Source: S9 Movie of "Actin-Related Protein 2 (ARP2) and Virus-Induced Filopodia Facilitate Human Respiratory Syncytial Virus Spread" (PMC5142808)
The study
The authors use siRNA to deplete ARP2, a subunit of the ARP2/3 complex that takes part in actin polymerization, in the human lung epithelial cell line A549, and test what this does to RSV infection and to the cells.

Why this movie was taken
It is the uninfected (mock) ARP2-knockdown condition of a four-movie set on confluent monolayers (control or ARP2 siRNA, mock or RSV-GFP infected). Cells were transfected with ARP2 siRNA 48 h before mock infection. They stably express LifeAct-TagRFP, which labels F-actin (red). Nuclei were labelled with the live DNA dye SiR-DNA, presumably the blue channel. In the infected movies GFP marks infected cells; no virus was added here. Single-panel confocal view, 63x objective, one image every 5 min. Imaging began 24 h after mock infection; the printed clock (h:min:s) starts at zero and reaches 20:35:00. No scale bar is visible in the first and last frames.

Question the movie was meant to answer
How do uninfected ARP2-knockdown cells in a confluent monolayer behave over time, in their movement, shape and F-actin?

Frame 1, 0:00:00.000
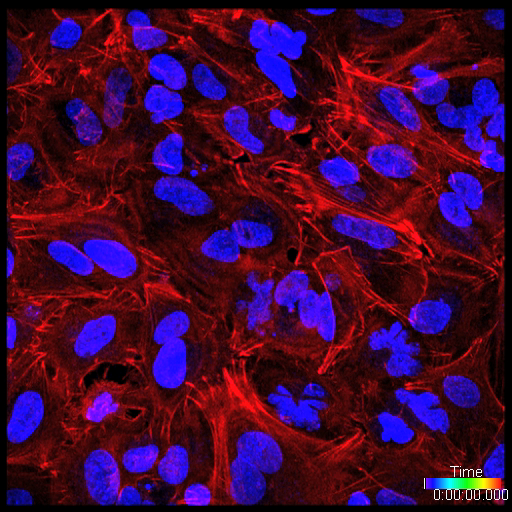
This is a confluent sheet of A549 lung epithelial cells about 72 h after ARP2 siRNA transfection, with no virus added. Normally the ARP2/3 complex nucleates actin branches from existing filaments, building the networks that push lamellipodia forward and help neighbours seal their contacts. Formins and other nucleators make unbranched filaments, which myosin II and crosslinkers gather into contractile stress fibres. The movie asks how the sheet moves, holds its shape and organizes F-actin when ARP2 is scarce and infection is not a factor.

At the start, LifeAct shows F-actin mostly in straight bundles and thick cables, some converging into fans, with short spiky bundles near cell edges and no obvious broad lamellipodia. That fits a bias toward linear actin, although crowding also suppresses lamellipodia and knockdown cannot be judged from this frame. The sheet is nearly continuous, with a few small gaps between cells.

Many nuclei are smooth ovals, but others are paired, deeply lobed or petal-shaped, and some have small DNA bodies nearby, probably micronuclei or fragments. Failed division or faulty chromosome segregation could explain these forms; ARP2 loss, SiR-DNA toxicity or A549 variability may contribute. Movement cannot yet be assessed.

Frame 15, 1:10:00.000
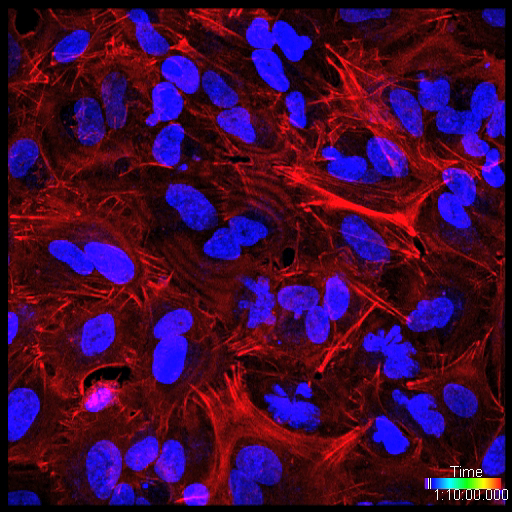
The sheet stays joined while its cells pull and shift in place. Right of centre, several parallel F-actin bundles draw together into one thick cable over about an hour, and nearby nuclei turn or change outline, as expected if myosin II is gathering linear filaments under tension. Fainter concentric arcs become clearer around the central binucleate cell; they may be contractile transverse arcs, although their even spacing could also come from optical interference.

Contacts are being remade unevenly. One small gap beside a little nucleus closes between about 35 and 45 min as spiky F-actin bundles occupy the site; no broad lamellipodium is evident, so contraction or shifting neighbours could have sealed it. The gap below the binucleate cell widens instead, and another opens at the upper-left edge.

The petal-shaped nuclei persist for 70 min without aligning or separating chromosomes, favouring malformed interphase nuclei over ordinary mitosis. Without the control siRNA movie, none of this can be attributed to ARP2 loss.

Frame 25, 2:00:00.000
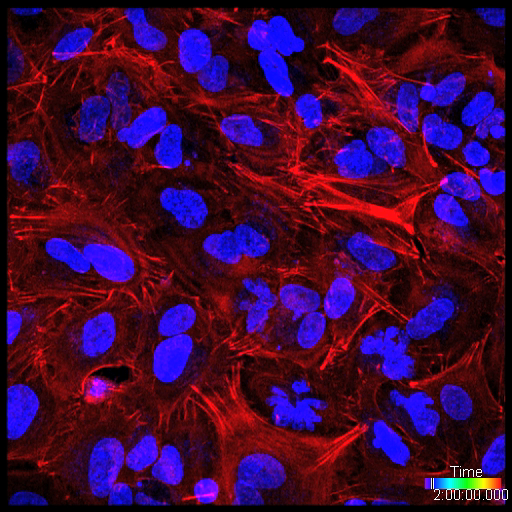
The sheet now reseals several openings while its actin cables are redistributed. The gap below the central binucleate cell, which had been widening, shrinks by 1:25 and is essentially gone by 1:35; the upper-left gap and the slit above the binucleate cell also close or nearly close. Short F-actin bundles lie at the central site afterwards, with no obvious broad lamellipodium, so spreading or tension-driven convergence of neighbours could have sealed it. The gap beside the small, actin-rich nucleus stays open, so closure is local.

The thick cable right of centre partly separates into strands, suggesting that bundling is reversible as tension or adhesion shifts. The concentric arcs fade too, through disassembly or a change in focal plane.

Two upper nuclei shift together toward the top edge while a neighbour below rotates, showing that cells or their nuclei remain mobile within the crowded sheet. The petal-shaped nuclei still show no chromosome separation after two hours, so ordinary mitotic progression is increasingly unlikely, although prolonged mitotic arrest remains possible.

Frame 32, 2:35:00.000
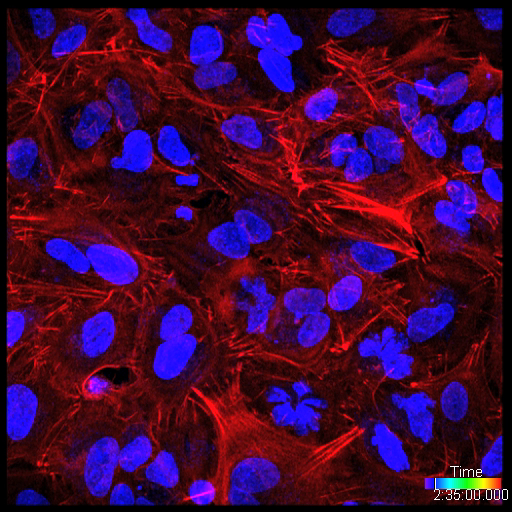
One cell left of centre goes through mitosis. Its DNA is already granular at 2:00, probably prophase, condenses further by 2:05 and forms clumped chromosomes in a cleared zone by 2:10, consistent with nuclear envelope breakdown. A compact plate stands at 2:20-2:25, and two sets separate by 2:30, moving farther apart by 2:35. The faint F-actin outline that was round at 2:25 narrows between the two sets from 2:30, and by 2:35 it encloses the lower set separately, so a cleavage furrow is probably closing.

Gaps open around this cell by 2:15, probably because it rounds up, loosens its basal adhesions and pulls on its neighbours. During anaphase the smaller gaps nearly close while the one on its right narrows, perhaps as the cell elongates and neighbours relax.

This cell reaches anaphase about 20 minutes after chromosomes become distinct, so neither dye nor imaging blocks segregation in every cell; its own ARP2 level is unknown. The petal-shaped nuclei remain unchanged, which strengthens the case for malformed interphase nuclei without excluding arrest.

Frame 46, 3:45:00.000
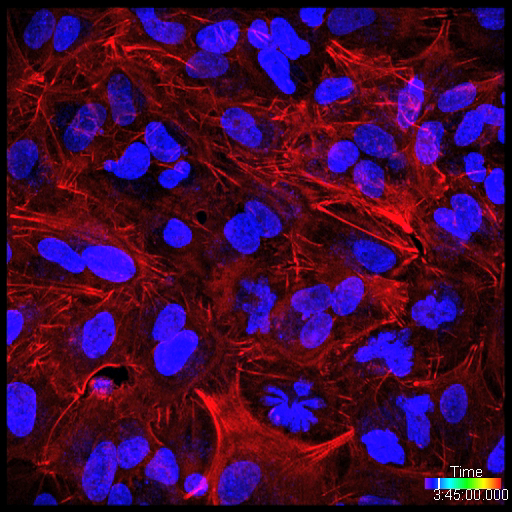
The dividing cell left of centre completes mitotic exit. At 2:40 a bright F-actin band lies between its separating chromosome masses and touches the neighbouring gap, and by 2:45 to 2:50 each mass sits within its own F-actin outline, with the upper daughter tapering toward the gap. Cytokinesis is therefore likely, although a closed midbody is not resolved. The lower mass expands into a smooth oval nucleus by about 3:00 to 3:20 and the upper one re-forms as a two-lobed nucleus. The gap shrinks from a ragged slit to a small hole, consistent with the daughters respreading.

One smooth oval nucleus at the right becomes lobed from about 3:10 and is a compact cluster of lobes by 3:45, with no plate or segregation seen. Lobing can therefore develop without a visible failed division, perhaps through cytoskeletal forces on a deformable envelope, although abnormal mitotic entry is possible. The older petal-shaped nuclei persist.

The bright actin knot above the right-hand cable disperses into finer bundles by 3:00, probably as local tension or adhesion falls. Right of the central nuclear trio, a ribbed F-actin fan appears by 3:35, possibly a protruding edge; residual ARP2/3 or linear-filament assembly could support it.

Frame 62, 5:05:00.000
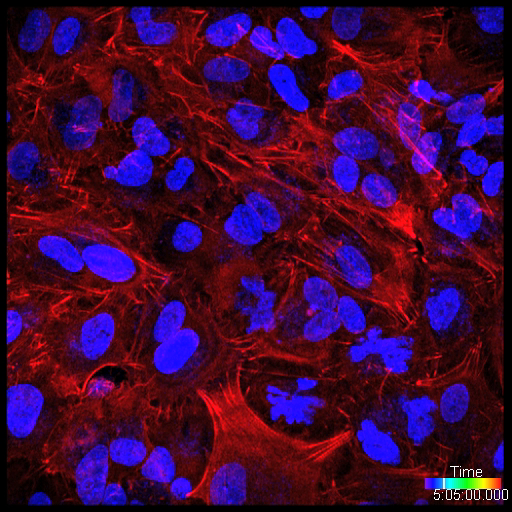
The cell right of centre reorganizes its actin as if shifting load from a few thick cables to a broader array. The long V-shaped bundles that converged on the gap break into finer strands by about 4:15 to 4:25. The ribbed fan then becomes continuous with parallel bundles running beside this cell's nucleus, which turns and shifts along them. The fan therefore probably belongs to this cell rather than to the nuclear trio. The thinning is brief where the V met the gap: a short, dense F-actin knot rebuilds there from about 4:45 and is prominent at 5:05 while the gap persists. Myosin-driven remodelling with shifting adhesions is likely.

The small hole left by the earlier division closes by 4:00, completing the local reseal.

The newly lobed nucleus at the right smooths into a compact oval from about 4:25, without segregating. A smooth nucleus above the central pair becomes notched by about 4:50. Some lobing is thus reversible, favouring envelope deformation over failed division there. The older petal-shaped nuclei shift shape slightly but stay unresolved after five hours.

Two nuclear trios rotate as groups, perhaps each within one multinucleate cell.

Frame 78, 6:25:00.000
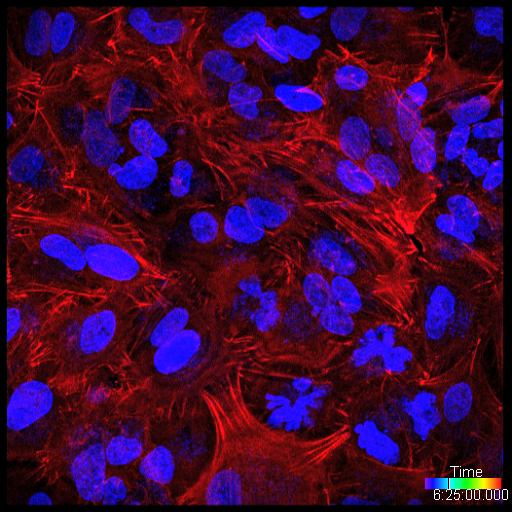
The sheet nearly closes its long-lived gap beside the small, actin-rich nucleus. The hole is still open at 5:45, shrinks by 6:00, is a slit by 6:10 and leaves only specks by 6:25, as F-actin bundles from the surrounding cells span it. The small DNA body dims but is still detectable beside the closing site at 6:25, so it may be a dying cell's remnant that neighbours are covering or displacing; expulsion is not visible. Neighbours could have closed the hole by spreading or contracting, and no broad lamellipodium is evident.

Right of centre, the earlier load shift partly reverses. The dense knot beside the persistent gap gains converging bundles throughout this interval, while the fan below narrows into a compact, spiky patch that stays dense. The adjacent nucleus shifts away and loses the bundles across it. Tension there probably cycles between adhesion sites.

Above, a long nucleus turns steadily from steep to nearly horizontal, and both trios keep rotating, indicating continued intracellular or whole-cell movement without net migration of the sheet. The petal-shaped nuclei rearrange their lobes but never segregate, further weakening ordinary mitosis.

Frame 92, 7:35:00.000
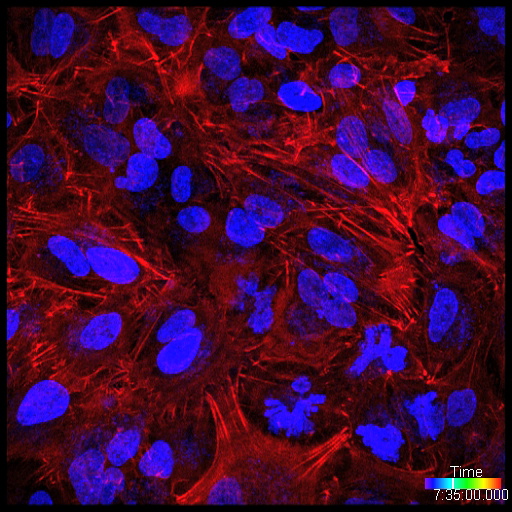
A cell at the upper right lets go of the adhesion that held it by the persistent gap, recoils, and is probably starting to die. The dense F-actin knot there frays into bundles from about 6:50. At 7:10 a bright, narrow strip still runs from the cell's nucleus toward the gap; between 7:15 and 7:30 the strip and most of the knot are lost, and a second small gap opens beside the first. The nucleus pulls away from its elongated neighbour toward the cluster at the right. It shrinks and its DNA signal rises by 7:20 to 7:25 as it turns from a smooth oval into a lobed clump, while a bright spindle-shaped nucleus beside it also shrinks. Paired condensation favours early apoptosis, in one binucleate cell or two neighbours, although envelope buckling after lost tension could look similar at first.

Nearby nuclei left of the recoil carry parallel F-actin fibres across them, probably a perinuclear actin cap, and keep smooth outlines, consistent with tension shaping the envelope.

The lower petal-shaped nucleus gathers its lobes into a crescent. Its uppermost lobe stays tethered to the main mass by a thin stalk, so it has not become a micronucleus.

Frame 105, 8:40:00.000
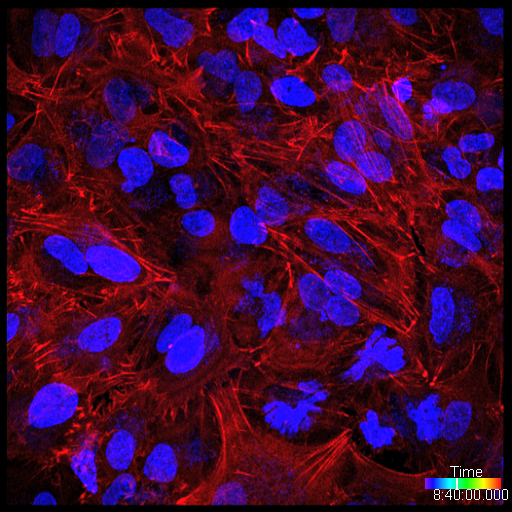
The recoiled cell at the upper right now appears to be completing its death. Its lobed nucleus breaks into separate DNA bodies by 7:45, the neighbouring condensed nucleus rounds to a small ball by 7:55, and both shrink to a small cluster by about 8:30 beside a large oval nucleus that stays smooth. A curved F-actin edge lines a small gap beside them from about 8:00, and the gap is closing by 8:40, consistent with neighbours resealing the space. This looks like apoptotic fragmentation, though no death marker confirms it.

Two other cells pull away from the sheet. At the lower left, a gap with spiky F-actin edges opens by 8:20, actin-rich puncta appear by 8:30, and a nucleus shrinks and becomes speckled. Death with blebbing is plausible, but early mitotic rounding is not excluded. At the lower right, one petal-shaped nucleus compacts as a broad gap surrounds its cell by 8:40, suggesting retraction.

The cables converging on the persistent gap thin, consistent with lost tension, while cap-like fibres remain over the nearby nuclear trio. The stalked lobe of the lower petal-shaped nucleus folds back against its main mass, again without separating.

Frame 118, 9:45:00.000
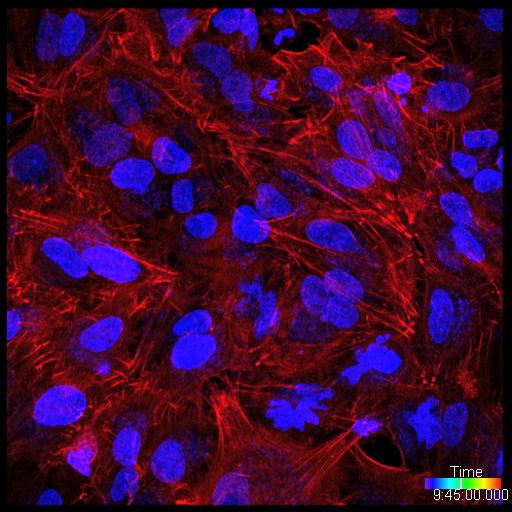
Two cells near the top of the sheet divide, one after the other. The first has granular DNA by 9:00 to 9:05, clumped chromosomes by 9:10 and a plate in a rounded cell by 9:15 to 9:25, as a gap opens around it, consistent with loosened adhesion. By 9:35 two sets have separated, one close to the edge of the field. Its neighbours face the gap with spiky, concave F-actin edges, probably strung between remaining adhesions under tension. Just below, a smooth nucleus stays intact until 9:35, then collapses into chromosome clumps by 9:40, suggesting abrupt nuclear envelope breakdown. Their timing again contrasts with the petal-shaped nuclei, most of which stay unresolved.

The lower-right petal nucleus instead shrinks into a compact, actin-associated body by 9:25, and its gap becomes rounded with a smooth F-actin rim, favouring death or retraction. The speckled lower-left nucleus compacts without forming a plate, making mitotic rounding less likely there. At the upper right, the DNA bodies beside the large oval nucleus dwindle to specks, consistent with clearance or loss from this plane.

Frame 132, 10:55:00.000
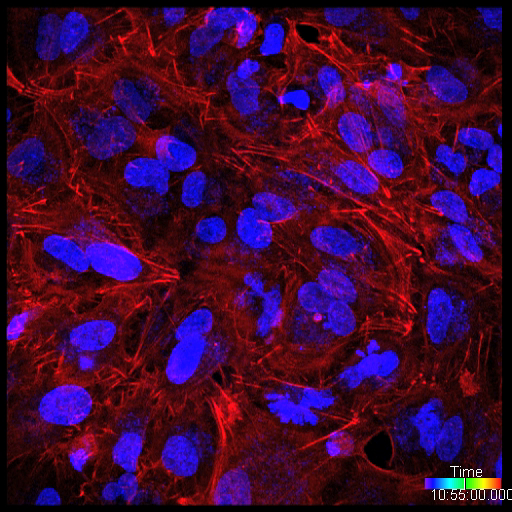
The cell just below the upper gap completes chromosome segregation: its clumped DNA forms a plate by 9:55 that is still present at 10:05, and two sets are clearly apart by 10:15, about 35 minutes after chromosomes became distinct. By 10:55 one has become a compact, smooth nucleus while the other re-forms as small lobes beside an older nucleus. An F-actin-rich spot beside the smooth daughter could be cortex or division-site remnant, but no furrow confirms cytokinesis. The retained daughter of the mitosis above also regains a smooth nucleus by about 10:20, and its gap shrinks to a small hole, consistent with respreading. Its sister lies at the edge of the field and cannot be followed.

At the lower right, the compact DNA body moves away from the gap after 10:45, and F-actin now surrounds part of it. The bundles leading to it thin and the gap contracts, suggesting relaxation and resealing; a neighbour may be engulfing a dying cell, but engulfment is not resolved. The shrinking lower-left DNA further favours death there. Most petal-shaped nuclei still do not segregate while nearby cells finish mitosis.

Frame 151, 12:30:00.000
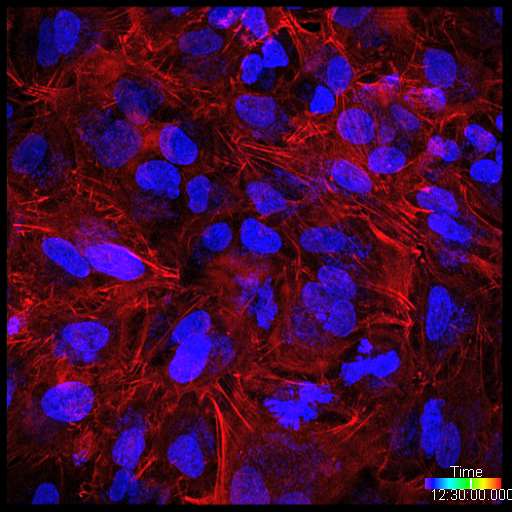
The sheet finishes resealing its lower-right wound. The gap left by the retracting cell narrows after 11:25, is a small hole at 11:40 and is closed by about 12:00. Over the same period the compact, actin-associated DNA body shrinks steadily inside the area of a large neighbour; F-actin forms a small ring there at 11:55, and only a faint DNA-stained remnant is left by 12:30. Engulfment and degradation by that neighbour fits this gradual shrinkage, although displacement out of plane is possible. No broad lamellipodium is evident, so convergence of neighbours under tension remains plausible for the closure. The lower-left DNA also dwindles further.

Near the upper gap, the re-forming lobed daughter becomes smoother as the older nucleus slides away from it, and it comes to rest beside the nucleus from the mitosis above.

At the upper right, a dim nucleus becomes visible by 11:25, then condenses into an irregular, actin-associated clump by 12:15, perhaps another dying cell, though focus contributes. In the nearby trio, cap-like fibres weaken as the uppermost nucleus rounds, consistent with reduced perinuclear tension. The main petal-shaped nuclei still do not segregate.

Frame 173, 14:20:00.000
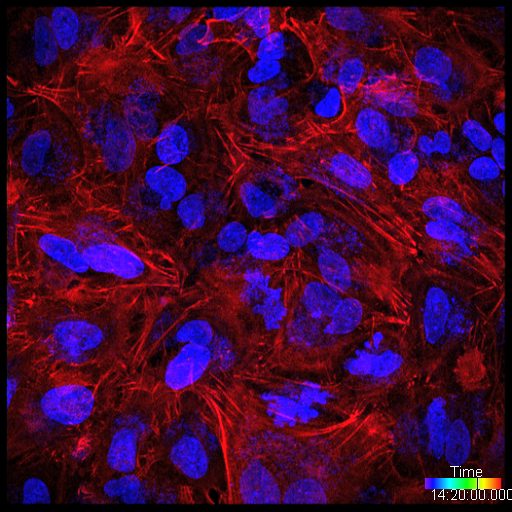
A cell just above the central row of nuclei, whose nucleus was the upper one of the central pair, develops a dye-free zone beside that nucleus, and the nucleus flattens against it. A faint zone is present by about 13:05, and by 14:20 it is clearly ringed by speckles of DNA dye. A swollen vacuole, a body taken up from a neighbour, or a juxtanuclear organelle cluster surrounded by dye-loaded vesicles could produce this; nothing labels its contents.

Near the upper gap, now closed, the compact daughter nucleus becomes cradled by a curved F-actin cable from about 13:25 to 13:45. This is probably cortex or a contractile neighbour boundary. The nucleus to its left becomes notched, another smooth interphase nucleus deforming without chromosome segregation.

At the lower right, a DNA-free F-actin patch appears by 13:05, brightens by 13:25 and spreads into a spiky disc, where a smaller one came and went between about 9:35 and 11:10. A second patch forms by 13:40 where the nearby cables converge. Recurrence at one site favours local actin assembly or a surface ruffle over a corpse remnant.

The persistent right-hand gap nearly closes while a small hole opens along the cable above it, suggesting that tension is still being redistributed. The petal-shaped nuclei remain unresolved.

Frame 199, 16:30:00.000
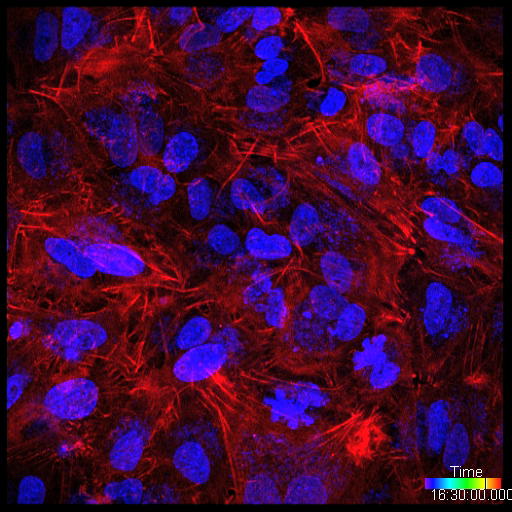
The cell at the lower right gathers and releases F-actin repeatedly where its cables converge. A dense rosette is present by 14:40, and from then on its bright area rises and falls irregularly, mostly at 10 to 25 min intervals, with strong peaks near 15:05 and 15:55 and a diffuse state at 16:25 before it re-forms at 16:30; the earlier disc nearby fades. Such changes within a single 5 min interval fit pulsed actin assembly or actomyosin contraction, though a dorsal ruffle moving through focus could look similar.

Along the right-hand cables, the small hole closes by about 15:45 while the persistent gap at their far end reopens, again suggesting redistributed tension. The adjacent nucleus turns steeper beneath its actin fibres, and a small DNA body appears beside it, possibly a micronucleus.

The dye-free zone beside the central nucleus persists as a narrower slot, still ringed by speckles. The curved cable cradling the compact nucleus near the top disappears by about 15:30, and a small gap reopens next to that nucleus. The notched nucleus beside it smooths, another reversible deformation.

The petal-shaped nucleus at the right resolves into a lobed mass touching a smoother oval one, without a plate. Lobe rearrangement is likelier than mitosis; the lower petal nucleus persists.

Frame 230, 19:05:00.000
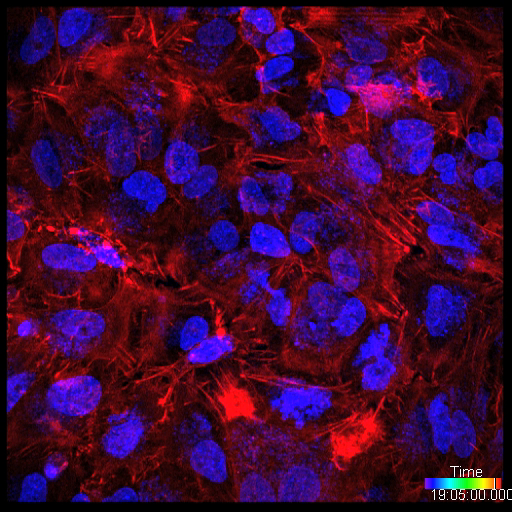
Two cells abruptly lose their grip on the sheet, probably in the course of dying. Left of centre, a cell whose long nucleus and cables were intact at 17:35 has retracted by 17:40: its F-actin is broken into beads and trailing strands, a gap has opened beside it, and its DNA then becomes narrow and speckled. The gap persists to 19:05. Below the centre, the larger nucleus of a pair is intact at 18:40, begins to shrink by about 18:50 and is compact by 19:05, as its cables vanish and retraction fibres remain. No plate forms in either, favouring apoptotic contraction over mitotic rounding, though no death marker is present.

An F-actin patch at the base of this second cell's cables is faint at 18:40 and dense by 18:50, as the nucleus starts to shrink, so a contracting neighbour could be pulling on the cell rather than only filling the space it leaves. The lower-right rosette keeps pulsing, swinging between dense and diffuse from one image to the next (dense at 18:40 and 18:55, diffuse at 18:45 and 19:00), while most of the field stays steady; focus alone is therefore unlikely to explain it. A slit opens above the cell with the dye-free zone by 19:05. The petal-shaped nuclei grow more finely lobed, still without segregating.

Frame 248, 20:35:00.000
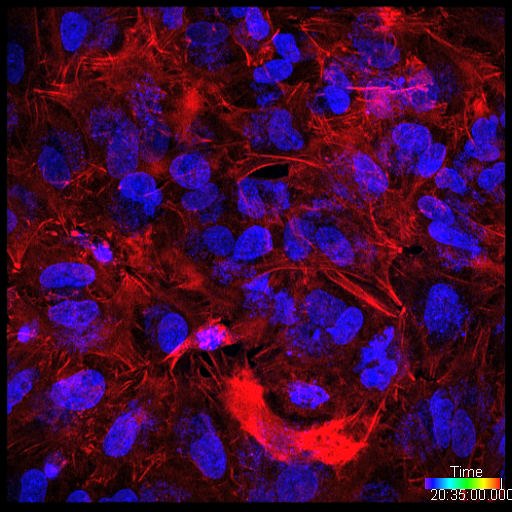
The petal-nucleated cell at the lower centre finally changes state at the end of the movie. Its broad, lobed DNA contracts into a compact, speckled mass between about 19:35 and 20:05, inside a rounded zone of weak F-actin. The F-actin patch beside it extends by 19:50 and at 20:05 meets the rosette, forming a dense crescent partway around this cell. The crescent is not steady: both ends brighten and fade within 5 to 10 min and not in step, so it is thin at 20:10 and dense again at 20:35. It lies along the concave cable edge of the large neighbour, over that cell's dye-speckled territory, so the neighbour is its likely owner. In other epithelia neighbours assemble protrusions and discontinuous actomyosin cables around dying cells (PMC7810754), so this may be an early extrusion response, although the rosette pulsed for hours before this cell collapsed. Without a plate, death is likelier than mitosis, though late mitotic entry remains possible.

Both earlier collapsed cells shrink further. The one left of centre loses most of its F-actin beads as its gap narrows; the other keeps gaps spanned by retraction fibres. The slit above the cell with the dye-free zone widens by 20:05 beneath a smooth F-actin arc, probably a tensile edge. The right-hand petal nucleus remains unresolved.

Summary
In this confluent, uninfected A549 sheet, cells pull against neighbours through F-actin bundles, probably under myosin tension, and continually reopen and reseal gaps. Much of the sheet stays in place while nuclei turn and cables gather and split: the right-hand V of cables is dense at 0:00 and 3:45, rebuilds after thinning near 4:15, and collapses between 7:15 and 7:30. Gaps at the centre and lower left closed by 1:35 and nearly closed by 6:25; the right-hand gap repeatedly narrowed and reopened.

At least three cells divided. One reached anaphase about 20 minutes after its chromosomes became distinct (2:10-2:30) and showed a probable furrow by 2:40; two others had segregated their DNA by 9:35 and 10:15. Several petal-shaped nuclei rearranged for hours without segregating.

From about 7:20, some cells condensed, fragmented or retracted, probably dying; the lower-right wound left by one sealed by about 12:00. More collapsed from 17:40 onward. One petal-shaped nucleus compacted between 19:35 and 20:05 as a pulsing F-actin crescent formed beside its cell.

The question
Partly answered. These cells hold a largely continuous sheet and move mainly by local shifts, rotation and retraction, without coordinated migration (compare 0:00, 8:40 and 20:35). They remodel bundles, fans and spiky edges, with no obvious broad lamellipodium at the gaps (0:00, 3:45), and late in the movie they build dense, pulsing local patches. The matching control-siRNA movie shares the stress fibres, lobed nuclei, gaps and deaths. Its nuclei moved farther per 5 min (median 1.2 against 0.8 pixels) and its gaps covered more of the field (about 3% against 1%). This fits reduced motility with ARP2 siRNA, but it is one field each, with different nuclear density and no measure of knockdown in these cells. Cell shape is less certain because most borders are unmarked, and one optical plane misses structures.

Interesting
First, petal-shaped nuclei persist while neighbours divide; one lasts over 19 hours before collapsing. They are probably misshapen interphase nuclei, though prolonged arrest is possible. Lobed and ring-like nuclei also occur in the control, so ARP2 loss is not required for lobing as such. SiR-DNA with light impairs chromosome segregation in other human cell lines (PMC10509460), and the dye can cause DNA damage responses and G2 arrest (PMC5962532). Lamin and phospho-histone H3 staining, with dye-free controls filmed from transfection, would test the causes.

Second, two F-actin patches on one large lower cell pulse strongly between successive images, the rosette from about 14:30 and the other from about 18:45, independently of each other and of the rest of the field. Equivalent flicker was not found in the control. Arp3-depleted fibroblasts lose lamellipodia and ruffles (PMC7882613), so if these are ruffles, residual ARP2/3 is one explanation; contractile pulses are another. The crescent they form around a collapsing cell (20:35) may be an extrusion response. Confidence is high for the pulsing and low for its cause. Faster imaging, ARP2 staining, myosin and caspase reporters and z-stacks would separate these.

Third, speckled DNA-dye signal beside many nuclei is scarce at 0:00, evident by 8:40 and widespread by 20:35. It rises about as much in the control, so it is not specific to ARP2 siRNA; dye accumulating in vesicles such as lysosomes is the likeliest explanation. Lysosome and mitochondrial markers, plus dye-free and endpoint-only dye controls, would test it; the same controls could show whether dye or light contributes to the deaths.

